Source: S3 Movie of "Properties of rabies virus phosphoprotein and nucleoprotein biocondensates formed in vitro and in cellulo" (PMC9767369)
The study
Rabies virus transcribes and replicates its genome in cytoplasmic inclusions called Negri bodies. The authors study P and N in infected cells, in transfected cells making only these viral proteins, and as purified proteins in a test-tube system, to ask what builds such bodies and what physical properties they have.

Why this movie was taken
It belongs to the basic description of purified P in a crowded solution. There are no cells. P (20 µM, made in E. coli with a Strep tag) is in 3% PEG 8000, 125 mM NaCl, 20 mM Tris-HCl pH 7.5. A trace (50 nM) carries the dye Cy3, so bright areas (shown in grey) are where P is concentrated. Single panel, time-lapse epifluorescence, 63x oil objective. The methods give one image every 5 s; no clock is printed, and some of the 18 frames are repeats. Scale bar 5 µm.

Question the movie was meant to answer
How do the P-rich bodies behave over time, in position, shape and number, and what does this suggest about their physical state?

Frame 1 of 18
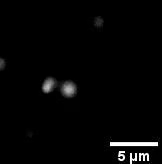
Purified rabies P has separated from solution into micrometre-sized, P-rich bodies, with no N, RNA or cell present, so P and the crowder are enough to build them here. From other work, P is a dimer whose folded dimerisation and C-terminal domains are joined by a flexible linker and preceded by a long disordered region (PMC11599015); many weak contacts between such molecules probably hold the dense phase together, and PEG favours it by excluding volume. In infected cells P also binds N and the polymerase L, linking the replication machinery inside Negri bodies, whereas tagged P made alone in cells stayed diffuse (PMC5498545).

The movie tests whether these bodies are liquid. Liquid droplets should drift, fuse on contact and relax to spheres under surface tension, whereas gels or aggregates would stick and keep irregular outlines.

At this moment two bright bodies lie about 2 µm apart, centre to centre, still distinct. One is nearly round, about 1.7 µm across, as surface tension would make it. Its neighbour is clearly elongated, about 1.6 by 1.1 µm, which could reflect a recent merger, two small droplets stuck together, movement during exposure or a stiffer material; one frame cannot decide. Weak signal between them may be blur rather than a bridge. Dimmer bodies farther away are probably out of focus, lying at a different depth. The Cy3-P signal between bodies is very low, consistent with strong partitioning, although display contrast may hide the dilute phase.

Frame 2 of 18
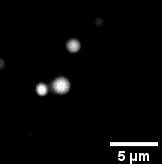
The P bodies behave as free, mobile particles. If each body matches its nearest predecessor, both members of the pair moved about 0.8-0.9 µm in roughly 5 s, within reach of Brownian motion for this size in dilute PEG, although local flow could contribute. They remain about 2 µm apart without fusing. The faint outlying bodies barely moved, so stage drift is not the cause; this weakens my earlier view that they are simply suspended at another depth, and they may rest on the glass.

The previously elongated body now looks nearly round, about 1.3 µm across, and brighter at its centre. That fits relaxation under surface tension, but the same elongated body turned end-on would also look small, round and bright, because more P would lie along the line of sight; blur in the earlier image is a third possibility. Its neighbour looks slightly larger (about 1.9 µm) and brighter; a focus change is enough to explain this, and no merger was seen.

A third round P body, about 1.5 µm across, has appeared nearby. It probably drifted into focus from another depth, since condensing to that size within one interval is unlikely.

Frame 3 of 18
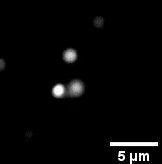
The two neighbouring P bodies appear to move as a pair. Matched by size and brightness, both travelled about 1.6-1.8 µm in the same direction, while the third body moved about 1.1 µm on a different course, toward them. A uniform flow would not produce this, and independent Brownian motion would rarely keep the two side by side. The pair may be in contact or hydrodynamically coupled, though local flow remains possible, and a 5 s gap leaves identities uncertain.

Their projected spacing fell only slightly, to about 1.9 µm, and they remain two bodies. The weak signal between them persists, but could still be overlapping blur rather than a P bridge. The larger body dimmed while its partner stayed bright, so it probably shifted in depth rather than lost protein. The outlying bodies stayed put but brightened slightly, suggesting that the focal plane also shifted.

All three mobile bodies remain roughly round, consistent with liquid droplets, but no fusion has yet tested this.

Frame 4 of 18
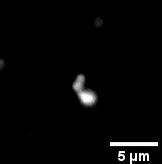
P bodies have come together: where three separate round bodies lay about 5 s ago, one composite remains in view, a bright body about 1.9 µm across joined to a dimmer, bent extension roughly 2 µm long. The likeliest reading is contact between the two members of the pair. The bright body carries about the signal the larger droplet had in frame 2, the extension about that of one small droplet, and their centres lie about 1.7 µm apart, continuing the pair's slow approach. The third droplet is then unaccounted for and may have left focus; it would have needed to travel about 3 µm to become the extension. The joining happened between images, so these identities remain probable only.

A bent, necked outline is not the resting shape of a liquid, so if the P phase is continuous here, surface tension should pull it round. Adhesion of stiffer bodies could give the same shape. The extension has two lobes and is about 0.9 µm wide, close to the elongated body of frame 1, so it may be that same body seen side-on again, itself perhaps two small droplets joined. Smear during the exposure and overlap at different depths are also possible.

The outlying bodies held position but dimmed, so focus probably shifted again. Rounding would favour a liquid; persistence of the bend would favour a gel or arrested droplets.

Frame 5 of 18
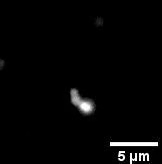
The joined P bodies now travel and turn as one unit, which strengthens the case for real contact. The bright body moved about 0.9 µm while its dimmer extension stayed attached, and the axis swung by roughly 15-20°. Chance overlap at different depths, or a droplet smeared during exposure, would be unlikely to reproduce such a similar bent shape twice, so I now give those readings less weight.

Rounding is slight at most: the two lobes of the extension look less distinct and its junction with the bright body somewhat broader, but the whole shortened only marginally. A focus change could account for this much. If the P phase is continuous across the junction, relaxation takes longer than about 5 s, meaning a viscous liquid with weak surface tension, or a gel. Alternatively, the droplets may be touching without having opened a full bridge. The extension is only about 0.9 µm wide, so its dimness probably reflects thinness as well as focus, rather than more dilute P.

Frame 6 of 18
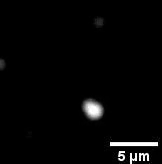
The joined P bodies now present one compact outline, a smooth oval about 2.5 by 2.0 µm, with no separate extension or neck in view. Two processes would produce this. Surface tension may have drawn the extension into the bright body without finishing the rounding, as in a viscous liquid whose P molecules swap weak contacts fast enough to flow over micrometres within about 5 s. Alternatively, the two-part body has tilted, so that the extension now lies over or under the bright body and is foreshortened.

Tilting needs no flow and is easy at this size: by my estimate, a body about 2-3 µm long in solution roughly twice as viscous as water should turn by tens of degrees in 5 s through Brownian motion alone. The outline went from about 3.2 to 2.5 µm in a single step after hardly shortening in the one before, which is more sudden than slow relaxation would suggest. The total Cy3-P signal is close to that of the previous image, so P was neither gained nor lost in quantity, and this fits both readings.

The oval's long axis still runs roughly along the former line from extension to bright body. One projected outline therefore cannot show coalescence; reappearance of the extension would argue for tumbling, and continued roundness for fusion.

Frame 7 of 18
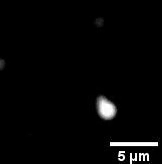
The P body is not a relaxed droplet: it is now a teardrop about 2.7 µm long, with a dimmer, tapering point on the side where the extension used to be. A simple liquid would not regrow a point from a smooth oval, so this supports tumbling: the extension was probably foreshortened in the oval view and is now turning back into the image plane. A small droplet newly joining from another depth could also produce the point. None was seen approaching, and total signal rose only to about what it was when the composite first appeared, which leaves little room for added P.

The point is much shorter than the roughly 2 µm extension of frames 4 and 5, and it widens into the main body with only a slight concavity on one side. That could mean P is being drawn through a broad junction by surface tension, slowly, as in a viscous liquid, but tilt would shorten and broaden the outline in the same way, so retraction is not shown.

The body moved about 1.4 µm while the outlying bodies stayed put, so it remains freely suspended. Loss of the point in every orientation, over several frames, is what a liquid would have to show.

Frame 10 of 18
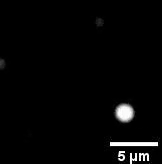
The P body is tumbling, and its second part is still attached. It looked nearly round first (frame 8, about 2.1 by 1.9 µm); about 5 s later, hardly displaced, it was plainly two-part again (frame 9), with a lobe about 0.9 µm wide joined through a slight neck to a rounder body, about 3.1 µm overall; then it became a near-perfect circle about 2.0 µm across (frame 10). A relaxed liquid droplet would not put out a micrometre-long lobe and take it back within 10 s, so the circles are most likely end-on views.

A newly arriving droplet is a poor explanation for the lobe. Total Cy3-P signal varied by only about 10% across the three images, whereas one of the earlier small droplets would have added roughly a third.

The two parts have thus stayed joined for at least about 25 s (frames 4 to 9) without merging into a sphere. The neck is nearly as bright as the lobe, so P may be continuous across it, and the bend of frames 4 and 5 is not apparent, which could mean slow partial fusion or a different viewing angle. Long-lived P-P contacts could arrest coalescence by making the dense phase very viscous or partly gelled. The composite moved about 2 µm in all while the outlying bodies stayed put, so it is free to turn.

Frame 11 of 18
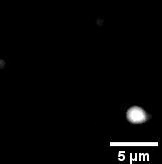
The P composite turns again: the circle has given way to a body with a blunt corner on one side and a faint nub reaching about 0.5 µm beyond it. This is what the two-part body of frame 9 should look like as its lobe swings out from behind the main body, still steeply tilted and mostly out of focus, and it supports reading the circle as an end-on view.

A fresh small droplet touching a truly round one is less likely, because total Cy3-P signal is essentially unchanged. The nub also lies roughly along the direction of the body's 1.3 µm move, so smear during exposure may contribute.

The main body is about 2.0 by 1.9 µm and smooth, as expected if each P droplet was liquid enough to round up before contact. What has not happened is rounding of the pair as a whole, about 35 s after the two parts were first seen joined. That implies very slow flow, or a small droplet stuck on with only limited fusion. The outlying bodies held position and dimmed, so focus shifted again.

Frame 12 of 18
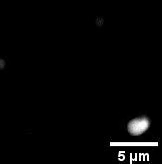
The P body is still a two-part object: the faint nub has given way to a broad, bright lobe, leaving an oval about 2.6 by 1.8 µm with a shallow dip on one flank. The oval lies across the body's 1.1 µm move rather than along it, so smear during exposure is no longer a good explanation.

Tumbling of one asymmetric P body now explains the whole series best, linking the ovals of frames 6 and 12 with the teardrop, circles, necked body and nub between them. A new droplet fusing here would have raised the total Cy3-P signal, which has not increased. The lobe outshines the main body perhaps because P overlaps in depth there, so brightness need not mean denser P.

About 40 s after the parts were first seen joined, they have not become a sphere. The broad, smooth junction suits partial coalescence, but a tilted view would hide a neck, so how far fusion has gone is unknown. In another movie of the same preparation, two P droplets merge into a pear that then keeps an axial ratio of about 1.25 for almost 70 images while resting in place, so stalled, incomplete fusion is not peculiar to this pair. The outlying bodies held position, perhaps still resting on the glass.

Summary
Purified rabies P condenses in PEG into dense, micrometre-sized bodies without N, RNA or cells. Many weak contacts between P dimers probably hold them together, while PEG favours them by excluding volume. Times assume 5 s per image; frames 1 to 12 are distinct (0 to 55 s), and frames 13 to 18 repeat frame 12.

At 0 s two P bodies lay about 2 µm apart, one round and one elongated; a third came into view by about 5 s. All were roughly round at about 10 s. By about 15 s a single composite remained in view, a bright body with a bent extension, which moved and turned as one unit. It then looked oval (25 s), teardrop-shaped (30 s), nearly round (35 s), clearly two-part with a slight neck (40 s, frame 9), circular (45 s), nubbed (50 s) and oval (55 s). Total signal stayed within about 15%, so one asymmetric, tumbling body explains these outlines best. The P bodies joined but were not seen to round into one sphere.

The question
The movie answers partly. The P bodies are mobile: the central ones travelled several micrometres while outlying ones stayed put, so stage drift is excluded. Three in view became one composite between frames 3 and 4. Its signal matches one large and one small droplet, so probably two joined and the third left focus. Round single bodies (frames 2 and 3) fit droplets shaped by surface tension. The composite, however, was still two-part at frame 9 and asymmetric at frame 12, so frames 8 and 10 are probably end-on views. This suggests sticky, very viscous or partly gelled droplets whose fusion is slow or stalls, rather than freely flowing liquid. Molecular exchange inside the bodies was not tested.

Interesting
1. P bodies may fuse incompletely. Asymmetry lasted about 40 s here, and in another movie of this preparation a merged pair stayed pear-shaped for almost 70 images. Other protein condensates, even at 3 µm radius, fused in about 0.03 to 1.8 s (PMC8514506), and Negri bodies in cells readily fuse and round up (PMC5498545). In simulations, slowly exchanging contacts arrest fusion (PMC11788481), so long-lived P-P contacts or ageing are candidates. Confidence that rounding is slow is moderate; the cause is a guess. Fast confocal stacks of trapped droplet pairs, plus FRAP at different ages and with N added, would test it.

2. P droplets may travel together before joining. Two kept about 2 µm spacing over frames 1 to 3 while moving, and the composite's parts lay about 1.7 µm apart, perhaps through hydrodynamic coupling or early contact; the later, mostly one-way travel suggests some flow. Confidence is low, as identities are uncertain. Tracking many pairs alongside inert beads in a sealed chamber would test it.

3. The outlying P bodies stayed fixed and faded unevenly, flickering together, as focus changes would cause; bleaching may add. Most bodies in the sedimentation movie of the same preparation also stay in place, so adhesion to glass is likely. Ripening is poorly supported, since the composite did not gain signal. Passivated glass, z-stacks and lower illumination would separate these.

